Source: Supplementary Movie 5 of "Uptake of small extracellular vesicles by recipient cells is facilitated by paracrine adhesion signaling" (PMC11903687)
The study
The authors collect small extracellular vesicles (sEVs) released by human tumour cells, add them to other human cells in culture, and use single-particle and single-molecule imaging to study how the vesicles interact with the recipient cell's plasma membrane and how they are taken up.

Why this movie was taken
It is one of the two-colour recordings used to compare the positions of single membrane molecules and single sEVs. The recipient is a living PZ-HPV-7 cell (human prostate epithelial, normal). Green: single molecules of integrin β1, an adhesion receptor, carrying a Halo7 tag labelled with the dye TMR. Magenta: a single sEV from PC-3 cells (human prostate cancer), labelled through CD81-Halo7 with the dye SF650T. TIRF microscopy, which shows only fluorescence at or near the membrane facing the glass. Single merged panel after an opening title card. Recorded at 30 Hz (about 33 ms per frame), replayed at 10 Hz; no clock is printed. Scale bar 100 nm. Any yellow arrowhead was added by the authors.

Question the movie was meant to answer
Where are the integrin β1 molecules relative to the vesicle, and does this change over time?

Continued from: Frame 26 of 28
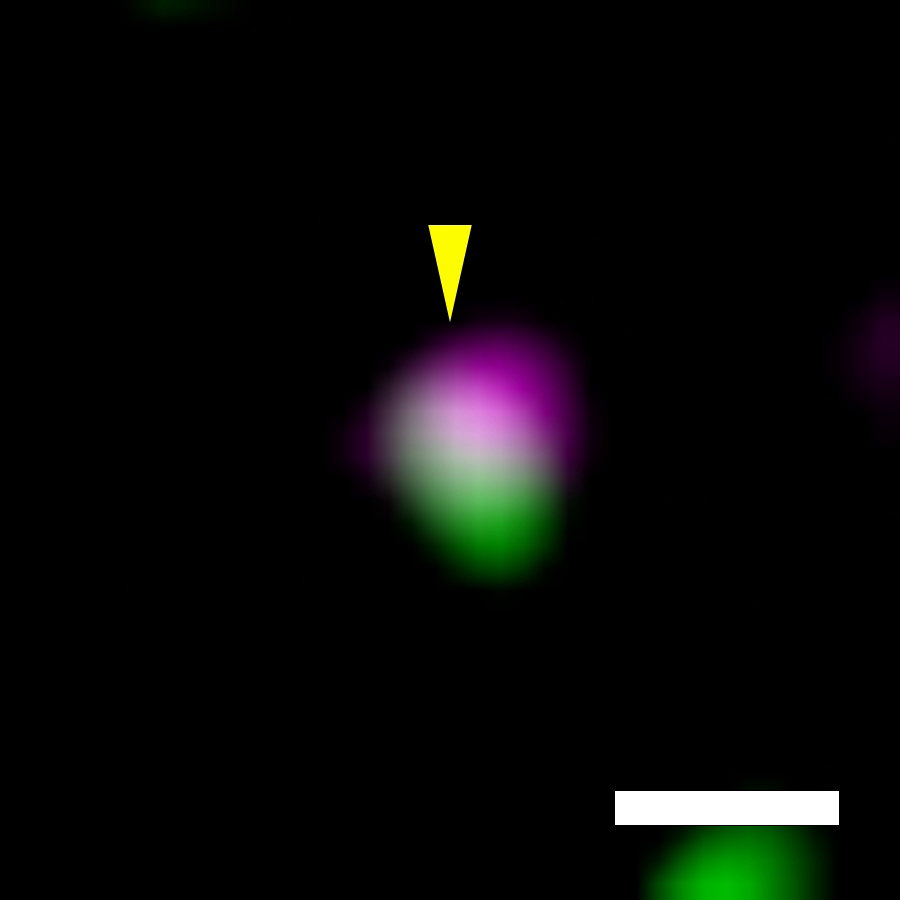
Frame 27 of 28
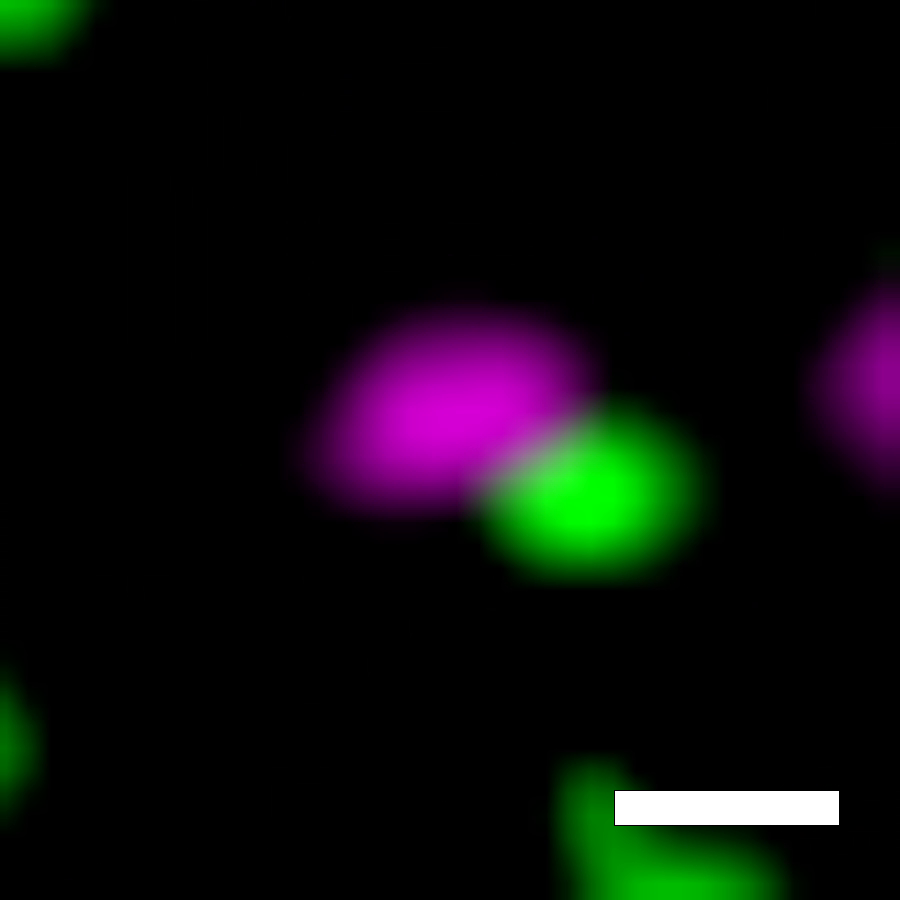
The β1 integrin has probably come loose from the vesicle, or is at the limit of its tether, about 300 ms after it was first seen there. Its TMR centre jumps roughly 50 nm, the largest step so far, while the CD81 centre shifts only about 10 nm, mostly the opposite way. They are now about 70 nm apart and overlap only at the rim. The authors' arrowhead, shown on the six recorded images of the last 200 ms, is gone, presumably ending the colocalised period.

The opposing motion weakens the hint of shared movement. A 50 nm step is ordinary for a freely diffusing integrin, so a weak, short-lived bond that broke fits well. The first views showed a similar gap, however, so one step cannot prove release, and the bright signal could be a different molecule.

The CD81 signal has partly recovered, so the earlier dimming was not uptake: the vesicle stays docked without close β1 overlap. The neighbouring CD81 signal at the field's edge has strengthened. It has been seen near the same place in several images, so a second, dim vesicle only partly in view is more likely.

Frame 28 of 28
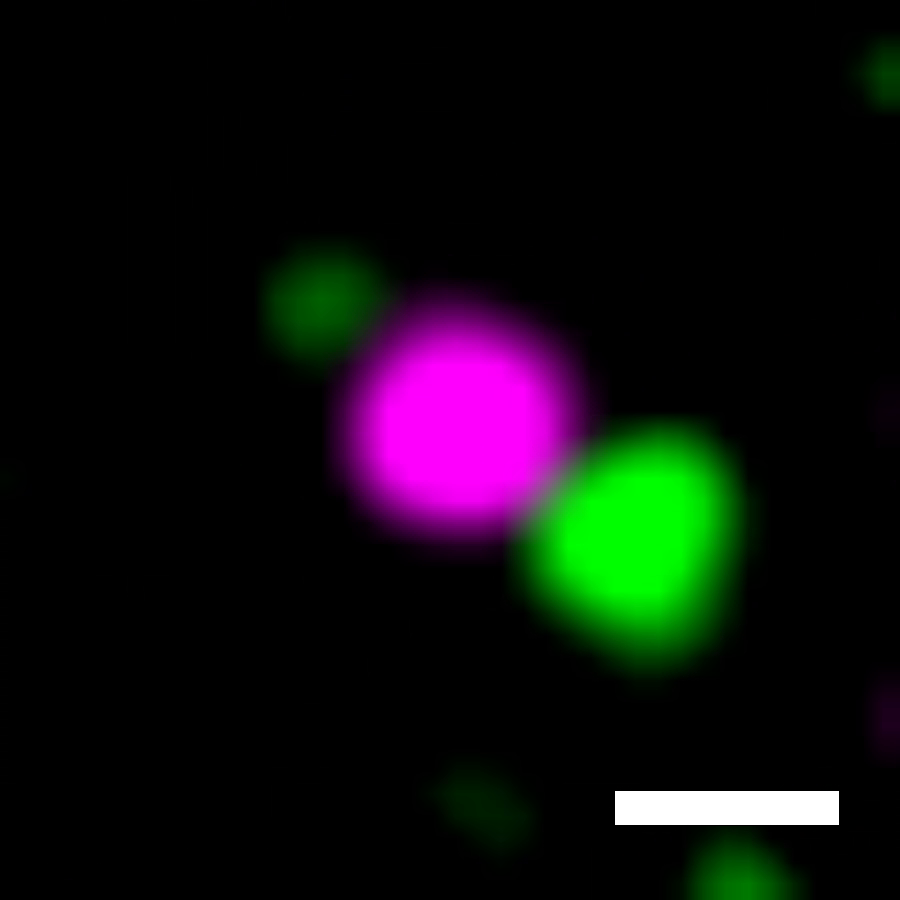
The β1 integrin has now moved clear of close overlap, which supports release from the vesicle about 330 ms after it was first seen beside it. Its TMR centre steps another 30 nm outward in the same direction while the CD81 centre moves about 5 nm, so they lie about 90 nm apart, beyond the 55-65 nm of the first views, and barely touch. Two successive outward steps are harder to dismiss as localisation error. Both are still short for free diffusion at the assumed rate, so the integrin may remain slowed or confined nearby. Its broader, lopsided signal could reflect motion during the exposure or a second molecule.

Overall, close association lasted roughly 0.2 s, which fits a brief, weak contact rather than stable anchoring, although chance confinement is not excluded. The CD81 signal is bright and compact, so the vesicle remains docked without uptake; unlabelled receptors may hold it. Another weak β1 appears about 80 nm away on the opposite side. The neighbouring CD81 signal is gone from its usual place, as it was in some earlier images. Its repeated return to the same edge still makes a dim second vesicle plausible, but not certain.

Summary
Integrin β1 is an adhesion receptor that diffuses in the recipient cell's membrane and slows or stops when activated or engaged (in fibroblasts and T cells, PMC8149821, PMC5076515), so vesicle-borne ligands could hold it briefly. The movie's clearest sequence is one β1 signal beside, then overlapping, then leaving a docked PC-3 vesicle. The file holds eleven recorded images, because frames 17, 21 and 25 repeat the one before, so the whole record lasts a third of a second. Counting from the first image (frame 15), β1 sat 55-65 nm from the vesicle's centre until 67 ms (frame 18). From 100 ms (frame 19) to 267 ms (frame 26) it lay about 13-35 nm away, on the same side as before, while most nearby β1 signals lasted only an image or two. At 300 ms it was about 70 nm away, and at 333 ms about 90 nm, barely touching. The CD81-marked vesicle stayed within about 20 nm throughout, with no sign of uptake, though so short a record would seldom catch it. A weak, short-lived bond is a good explanation, but chance confinement, or one integrin replacing another, is not excluded.

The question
Β1 lay beside the vesicle at first, overlapped it for about 0.2 s, then separated, so its position does change over time. Frames 15-18 show the integrin at the rim, frame 22 the closest overlap, frames 23-26 continued but off-centre overlap, and frames 27-28 separation. Other β1 molecules were scattered through the membrane, and a few weak signals briefly lay near the opposite rim. While they overlapped, the integrin's centre scattered by only 5-8 nm along each axis, about as little as the vesicle's, so it was as still as its partner. The movie answers the positional question clearly for this one pair, but only partly as biology: separations near 20 nm are close to localisation and colour-registration error, binding is inferred from residence alone, and one selected event cannot give a typical lifetime or exceed chance by itself. Signals are drawn about half as wide as those in the companion GPI-anchor movie by its own scale bar. Trimmed display contrast would explain this and would make signals look more separate than they are; all nanometre values here depend on the printed bar.

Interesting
First, the integrin was first seen on one side of the vesicle and left on another, roughly 75° around (frames 18 and 28); nearly all of that turn came in the single 50 nm step between frames 26 and 27. It may explore the contact rather than hold one fixed site, or a different molecule may have been picked up at that step. Confidence is low; faster imaging with a brighter, more stable dye would test it.

Second, the vesicle barely moved when β1 left. Other, unlabelled links probably hold it, but it could be wedged against the glass. In other work PC-3 vesicles bound laminin strongly, through their own integrins, and fibronectin hardly at all (PMC12042775), so laminin on the recipient cell is a good candidate. I am fairly sure of the immobility, not the cause. β1-blocking antibodies, recipient or vesicle β1 knockout, and vesicles on cell-free glass would separate these.

Third, weak β1 signals appeared near the opposite rim in frames 15, 20, 24 and 28, each for one image. The vesicle may receive repeated brief visits, so many weak contacts could add up to stable docking. Confidence is low, because these could be chance passages or noise. Comparing visit frequency and duration across many vesicles with randomly shifted positions, and with integrin- or laminin-depleted vesicles, would test it.

